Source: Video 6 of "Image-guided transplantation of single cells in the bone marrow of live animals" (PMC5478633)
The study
The authors combine a multiphoton microscope, a femtosecond laser that cuts a channel through the skull bone, and an optical tweezer, to place single blood stem or progenitor cells in the calvarial marrow of live mice.

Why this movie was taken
A cell can miss the optical trap when released from the glass pipette and settle on the bone surface. Here the tweezer beam, set to maximum power, is directed at such a misplaced cell. White is second harmonic signal from bone collagen, green is GFP (carried by the donor cell), red is autofluorescence detected around 600 nm. Single panel, field of view 360 µm (500 pixels, about 0.72 µm per pixel), 67 frames. The frame interval, the time the beam is applied and the exact donor cell type are not stated for this movie.

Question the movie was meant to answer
What, if anything, does the full-power tweezer beam do to the cell?

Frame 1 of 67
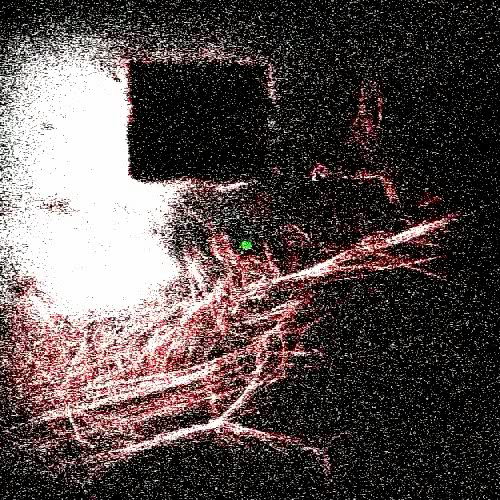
A single GFP-carrying blood cell has landed outside the channel meant to lead it into the calvarial marrow, some 45 µm from the nearest edge. Skull bone gives a strong second harmonic signal because its collagen I is packed into ordered fibrils. The laser has removed that matrix from a sharp-sided opening roughly 100 µm across, which gives a route to the marrow below. Around the stranded cell, branching collagen bundles that also autofluoresce are probably remnants of periosteum or other connective tissue on the bone surface.

In the marrow, a stem or progenitor cell would meet vessels, stromal cells and retention signals such as CXCL12; here it lacks that niche. A stray cell also spoils the count of delivered cells, so the authors aim the tweezer at it at full power with the stated purpose of killing it, not of retrieving it. An optical trap exerts only piconewton forces, so what the beam can do here is open: it could move the cell, leave it held by adhesion or fibres, or damage it by heating or photochemistry.

For now the cell is compact, round and about 8 µm wide, as expected for a small blood cell in suspension. Its concentrated GFP suggests a membrane still retaining cytosolic protein, though this does not prove viability. No beam effect is evident yet.

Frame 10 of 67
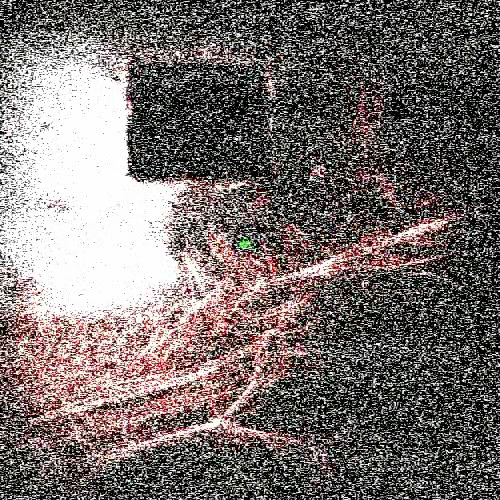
The donor cell stays where it settled on the bone surface, still compact and GFP-positive, so nothing so far shows that it has been trapped, dragged or lysed. Its centre shifts by little more than 1 µm, a fraction of its own width and not clearly distinct from jitter. It sends out no visible protrusion and does not crawl, so it is probably resting on the bone or weakly held by adhesion or fibres. Retained GFP argues against a large membrane rupture, because cytosolic GFP (about 27 kDa) would escape quickly through one.

The cell's outline becomes slightly ragged, but speckle rises steadily across the whole field, even inside the empty channel, so this is a detection effect (higher gain or stray light, perhaps from the tweezer) and not early blebbing. The same speckle hides the finest connective-tissue fibres, while the main collagen bundles keep their course, giving no sign of matrix damage. Whether the beam is already on cannot be told.

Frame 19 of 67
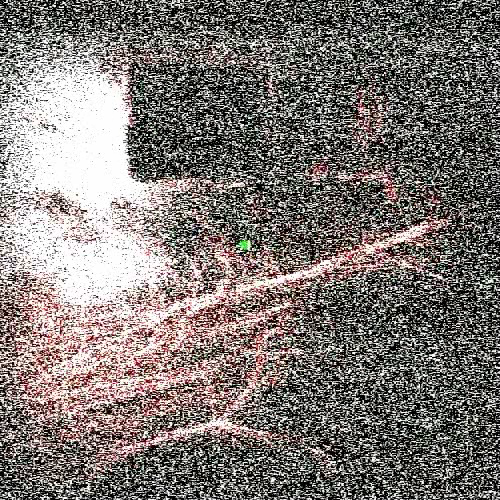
The donor cell stays on the bone surface and keeps its GFP, with no detectable lateral trapping or lysis. Its centre remains within about 2 µm of its earlier position. At the end of the interval its GFP looks more compact and slightly stronger, which argues against leakage or marked bleaching but does not show activation or recovery.

The surrounding tissue changes mainly between frames 17 and 19. The bone's second harmonic area shrinks and a darker cleft opens across it, while the main collagen bundle becomes more continuous and some finer fibres beside the cell fade. Such coordinated change, reaching more than 100 µm from the cell, is best explained by the skull shifting a few micrometres relative to the focal plane. The channel wall hardly moves sideways, so the shift is mainly axial; the operator refocusing, stage drift or animal movement would each do this and the movie does not say which. The section now probably lies slightly higher, cutting less of the curved bone and more of the overlying connective tissue. The cleft could be a surface groove or vascular canal. This shift could also account for the cell's stronger GFP, and small axial movement of the cell cannot be excluded.

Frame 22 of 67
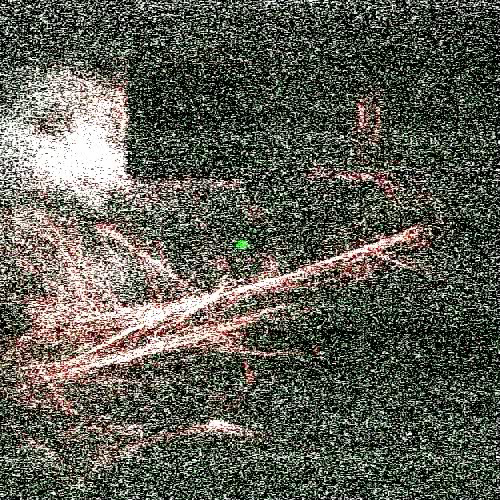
The focal plane keeps shifting through the skull while the donor cell stays put and retains its GFP, so this interval still shows no beam effect on the cell. The bone lobe nearest the cell loses much of its second harmonic in frame 20 and more by frame 22, giving way to crossing collagen bundles, and the remaining bone beside the channel then thins. In frame 20 a dark band also crosses the full width just below the channel, so a change in detection or illumination within that scan may exaggerate the step. A fork in the connective tissue fades, partly returns and fades again, which fits back-and-forth axial motion, whether by refocusing, breathing or drift, better than matrix destruction. Ablated collagen would not come back. The earlier cleft now looks more like a dip between two bone prominences than a vascular canal.

The cell's centre shifts about 2 µm, little more than the channel wall beside it, so trapping is not evident. Weak speckle in the GFP channel rises across the whole field, even inside the empty channel. That points to higher gain or stray light, possibly from the tweezer, since GFP leaking from one cell would spread outward from it and dim the cell.

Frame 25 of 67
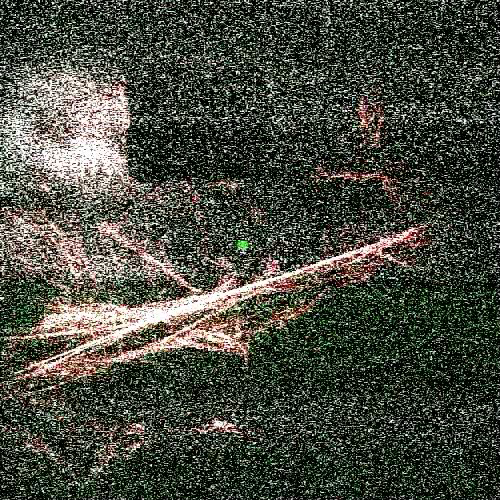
The donor cell remains compact, GFP-positive and within about 1 µm of its place, so it still shows no trapping or lysis. A stronger candidate trace of the tweezer comes in the latest scan: GFP-channel background rises abruptly across the full width, some 25 µm beyond the level of the cell, then weakens further on. If lines are scanned in that direction, a light source brightened partway through the scan. A parked beam exciting the cell's GFP or nearby tissue could do this, because the detector assigns that light to every point being scanned, but a gain change or another fluctuating source would look the same. Leaked GFP would not form such a band. The cell was probably imaged before this rise, so its intact state does not show its response.

The focal plane continues to rise through the skull, slowly at first, then more markedly in the last scan: bone thins while collagen strands sharpen and rearrange in section. Their strong second harmonic argues against heat denaturation, which would disorder the fibrils.

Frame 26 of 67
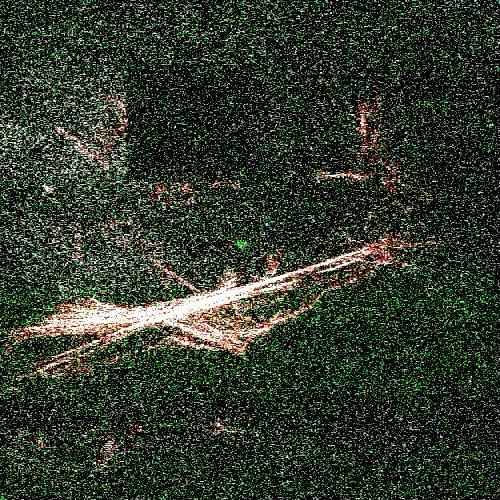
The donor cell stays in place, but its GFP becomes weaker and patchier in this scan, dropping by roughly a third, the first dip that could matter biologically. Bleaching or partial leakage through a damaged membrane could cause it, but axial displacement is the likelier reason: the bone beside the channel loses almost all its second harmonic signal in the same scan, some 100 µm away. The focal plane has probably risen off the skull, because thin, autofluorescent collagen strands now appear where solid bone was, as expected for periosteal tissue over it. The main collagen bundle keeps its strong second harmonic while its far end changes in section, so it shows no general denaturation. The cell's shift of 1–2 µm is no evidence of trapping.

GFP-channel background is now raised more widely, and is again strongest below the cell's level. A fluctuating source, whether the tweezer or something else, or out-of-focus tissue fluorescence is possible. Recovery of the cell's GFP would favour defocus over damage.

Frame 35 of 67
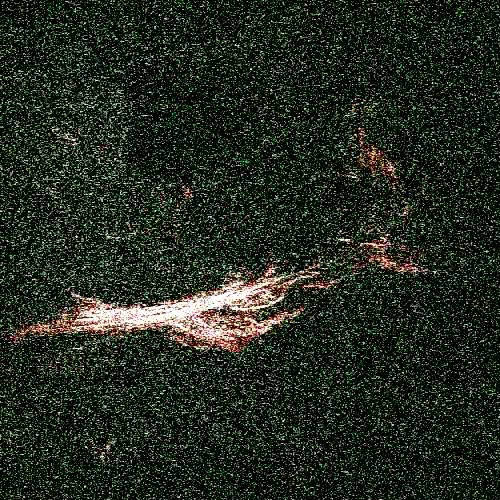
The donor cell leaves the imaged section between frames 26 and 27 and does not reappear at its resting site through frame 35, where GFP stays at background. GFP loss by lysis, rapid bleaching or displacement by the beam would each look like this. However, the bone beside the channel and the thin strands near the cell fade in the same step, so the simplest reading is that the focal plane rose above a small cell still lying on the skull. A straight strand of the main collagen bundle follows by frame 29, then the tissue holds nearly steady. Because focus does not return in this interval, the recovery test I proposed remains unanswered.

No debris or local GFP halo marks a rupture, though leaked protein would disperse quickly, and no GFP signal elsewhere in the field stands out from the speckle, so there is no sign of the cell having been carried to another place in this plane. The remaining collagen keeps its second harmonic signal, so it shows no widespread heat denaturation.

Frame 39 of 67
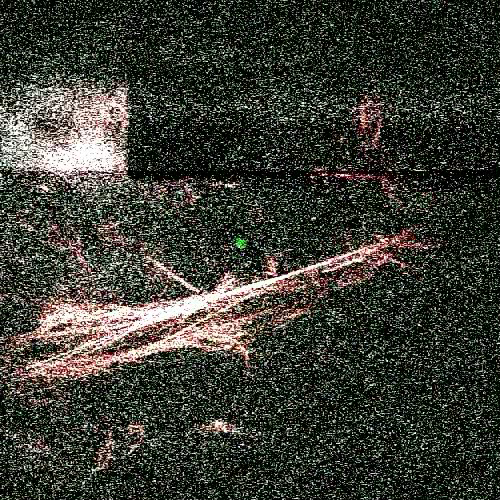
The donor cell was not lysed or carried away while out of view: a compact, GFP-positive cell about 8 µm wide reappears in frame 38 at the old resting site and is brighter in frame 39, close to its level before the gap. The skull is moving back into focus, retracing the earlier loss in roughly reverse order. The straight collagen strand returns over frames 36–38, then thin fibres and the cell, then bone. This answers the recovery test in favour of defocus and rules out complete bleaching or a large lasting GFP leak; a modest loss would be hidden by noise.

Collagen regains its strong second harmonic, so its fibrils were not destroyed. Bone beside the channel reappears suddenly in frame 39 but stops at one scan level, where a dark band crosses the full width, including regions without tissue. Illumination or detection therefore changed within that scan, and the sharp lower limit is not an anatomical edge. Retained GFP still does not prove viability, and whether the beam has reached the cell remains unknown.

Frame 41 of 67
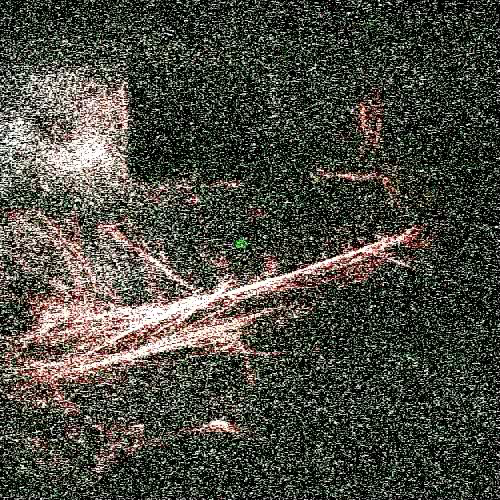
The donor cell remains at its resting site, within about 1 µm, so the recovery from defocus holds and still shows no trapping or lysis. Its GFP is flatter and patchier in frames 40 and 41, about a quarter weaker than in frame 39 even though the bone beside it is no less in focus. Slight bleaching would do this, but so would a small change in focus on the cell or the heavy noise, and it does not show leakage.

The skull continues back through focus. The thin collagen strand beside the cell extends toward the channel in frame 40 and persists, while diffuse second harmonic returns behind the branching fibres, probably from the curved bone lobe lost earlier. Bone beside the channel brightens and then dims, without a matching loss in the main bundle, so its fibrils have no evident heat damage.

Frame 40 repeats the break in the bone at the same scan level, again with a dark band across the full width, which fits a change in illumination or detection better than a tissue change. In frame 41 the band is gone and bone fades gradually past that level.

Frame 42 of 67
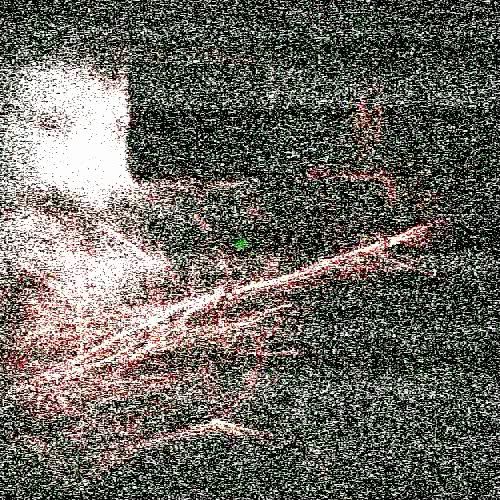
The skull moves sharply back into focus within this one scan, while the donor cell stays at its resting site, displaced by less than 1 µm and still GFP-positive. The beam therefore still shows no trapping, dragging or lysis. The cell's GFP looks ragged but is no weaker than in the scan before. It is perhaps a fifth lower than at a similar depth in frames 20–21, a difference that noise or a small axial shift explains as well as bleaching would.

Dense bone collagen regains a saturating second harmonic beside the channel, and the curved lobe lost around frame 22 returns beneath the connective tissue, confirming that it had only left the section. The main collagen bundle meanwhile thins and dims, and a lower strand lengthens. These opposite changes fit a deeper section better than a simple gain increase, although background speckle also rises unevenly. The channel wall keeps its position, so the motion is mainly axial.

A small dark gap in the bone, roughly 15 µm long, could be an osteocyte lacuna or a surface pit; one section cannot distinguish them.

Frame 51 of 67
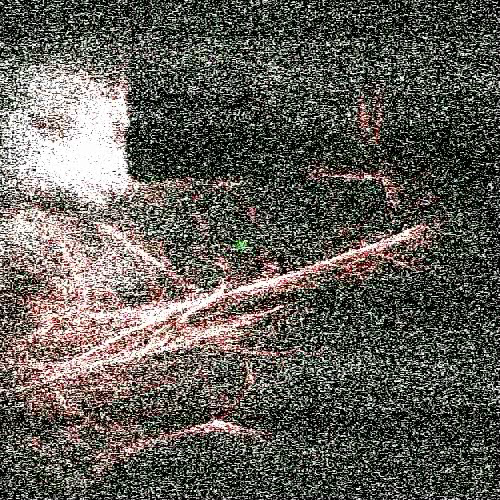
The donor cell remains on the bone surface, within about 2 µm of its resting site and still GFP-positive, so there is again no evident trapping, detachment or lysis. Its GFP, however, has dropped and not recovered: from about frame 44 it runs at roughly half the level seen in frames 19–25, flickering from scan to scan but never returning to it. Bone close to the depth of frames 20–21 is in section for most of this interval, and the GFP-channel background is not lower, so neither defocus nor lower detector gain is an easy explanation. Partial bleaching of the cell's GFP, by repeated imaging or by the tweezer beam, is likelier. Some leakage is possible too, although the signal holds near its new level instead of draining away.

The skull now moves gently back and forth through focus. The curved bone lobe fades by frame 45, returns in frame 47, then largely gives way to collagen strands by frame 51, when the bone beside the channel also thins. Breathing or refocusing could contribute, but the unknown frame interval prevents a test. The main collagen bundle keeps its strong second harmonic, so it shows no heat denaturation.

The dark gap in the bone persists throughout, so it is a real feature. It widens as the bone thins in frame 51, which makes a surface pit somewhat likelier than a single osteocyte lacuna.

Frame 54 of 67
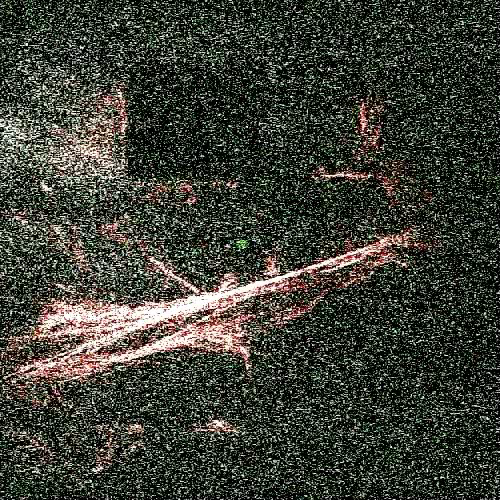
The donor cell stays on its resting site while the skull beneath it drops out of section again, so there is still no sign of trapping, dragging or lysis. Its centre moves only about 1 µm. Its GFP varies in outline from scan to scan but stays reduced, about 40% below frames 23–24, when a similar depth of bone was in section. It is no lower than in the preceding scans, so the loss is holding steady: this fits partial bleaching that has slowed or stopped better than ongoing leakage, though a small shift of the cell out of focus is not excluded.

Bone beside the channel loses much of its second harmonic signal in frame 52, regains a little in frame 53 and largely fades in frame 54. Meanwhile the main collagen bundle fills out and a splayed strand beneath it sharpens, so the focal plane is probably rising through the periosteal tissue. The cell remains visible with little bone in section, as expected for a cell lying on the surface rather than embedded in bone.

The dark gap opens into a broad hollow as the bone thins, further favouring a surface pit. GFP-channel speckle is field-wide, with no halo around the cell, so it does not suggest leaked protein.

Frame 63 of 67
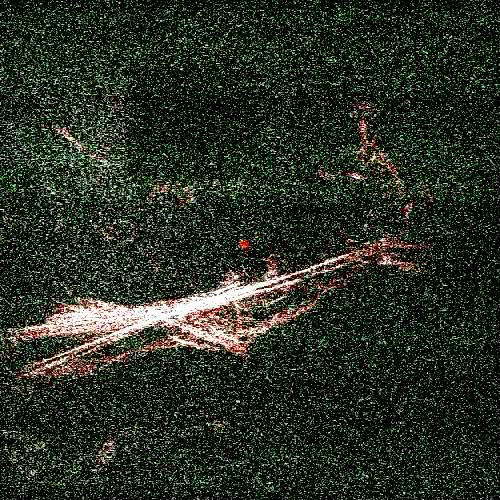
The donor cell undergoes its first change that defocus cannot explain, and it begins on one side. In frame 57 signal in the 600 nm channel appears over part of the cell while GFP remains on the other part; in frames 58 and 59 only a faint trace of it is left. In frame 60 the 600 nm signal spreads through the cell and already exceeds GFP, and by frame 62 it levels off while GFP falls to background. The beam has probably altered the cell photochemically, perhaps first where its focus met the cell, without trapping or dragging it: the cell stays compact, and its signal centre moves only about 2–3 µm, toward the side where the first patch appeared.

The skull keeps leaving focus, and bone and a thin strand fade, but defocus should dim both channels, not raise one. The change is confined to the cell, while collagen about 30 µm away keeps its second harmonic and its own 600 nm signal, so a gain change is also unlikely. Intense light could destroy GFP and create fluorescent oxidation products in damaged cytoplasm; in other cells and tissues, multiphoton damage raises endogenous fluorescence (PMC4208781). It could instead convert GFP itself to forms emitting near 600 nm, as reported under oxidative or low-oxygen conditions (PMC7405548). These frames cannot separate the two, nor prove death.

GFP-channel background rises unevenly in frames 60 and 61, consistent with stray tweezer light, though similar earlier bands came without this switch.

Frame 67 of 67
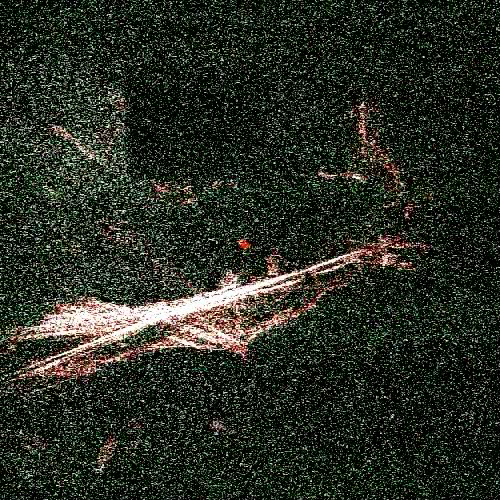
The donor cell keeps its new state to the end of the movie: it stays compact, as large as when it carried GFP, and within about 1 µm of where it lay in frame 63. It emits in the 600 nm channel in every frame at a nearly steady level, while its GFP stays close to background. A brief dark state or passing stray light would probably have relaxed, so a lasting chemical change is likelier. A small cell has no outside pool of GFP to replace what is bleached, and new synthesis usually takes hours.

The emission stays confined to the cell, so either the membrane still holds a soluble red-converted GFP, or oxidised, crosslinked products are fixed in damaged cytoplasm, in which case some native GFP could also have leaked out unseen. The authors describe this exposure as targeted killing, and broad autofluorescence is known from laser-damaged cells, but only a viability dye or later follow-up would show death. The collagen keeps its strong second harmonic, with minor focus changes, so any damage appears local.

The full-power beam therefore probably changed the cell photochemically without visibly dragging or bursting it, though the unmarked exposure time leaves cause unproven.

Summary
A donor blood cell that missed the optical trap lies on the skull surface, about 45 µm from the laser-cut channel, among collagen bundles that are probably periosteal. Without entering the channel it cannot reach the marrow vessels and stroma that would support a stem or progenitor cell, and the authors aim the beam at it to kill it. From frames 1 to 59 it stays compact and GFP-positive whenever in section, with no visible crawling or protrusion. The focal plane moves repeatedly through the skull, by refocusing or by motion: bone gives way to overlying collagen around frames 17–26, the cell is out of view in frames 27–37, and it returns at the same site in frames 38–39. That return rules out lysis or complete bleaching during the gap. Bone returns strongly in frame 42 and fades again from frame 51.

The cell's GFP then weakens in two stages. From about frame 44 it runs at roughly half its level in frames 19–25, including at similar depths. In frame 57 a patch of 600 nm signal appears on one side of the cell and mostly fades; in frame 60 this signal takes over the cell, and by frame 62 GFP is at background and stays there through frame 67. The cell keeps its size and remains within about 4 µm of its starting position throughout. Nearby collagen keeps its second harmonic, so its fibrils remain ordered. Times are in frames because the interval is unknown.

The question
The movie answers partly. The full-power beam probably changes the cell photochemically: GFP emission gives way to 600 nm emission, first locally in frame 57 and then throughout the cell over frames 60–62, and the change persists to frame 67. Loss of focus would not raise one channel while lowering the other, and the change is confined to the cell. The beam does not visibly drag the cell laterally or burst it; small axial movement cannot be excluded.

Two gaps remain. The exposure is not marked, so cause is inferred from the known experiment; raised background in frames 60–61 fits stray tweezer light, but similar bands came earlier. The authors call this targeted killing, but without a viability dye photodamage is likely and death is unproven.

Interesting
1. The cell's emission shifts and does not revert. Its GFP may have converted to a form emitting near 600 nm, as oxidative and low-oxygen conversion can produce (PMC7405548), or damaged cytoplasm may have gained autofluorescence, which is a known mark of multiphoton damage (PMC4208781, measured there at shorter wavelengths). I am confident of the shift, not of its cause. Emission spectra and lifetimes, with GFP-negative cells and varied oxygen, would separate these.

2. GFP is already about halved before the switch, and the 600 nm signal first appears on one side of the cell. Light dose may build up before the cell changes state, or the beam may first have touched its edge. I am confident of the dimming and moderately confident of the one-sided patch, which is clear in one frame; imaging bleach or a small axial shift could explain the dimming. Recording beam power and position with each frame, beside an unexposed GFP cell, would test this.

3. The cell keeps its place while the skull moves through focus and even after its emission changes. Integrin adhesion or entanglement in fibres could hold it against piconewton forces, although simple settling would also explain it without a strong trap. My confidence in anchorage is low. Calibrated pulling with integrin-blocking antibodies or collagenase could test it.

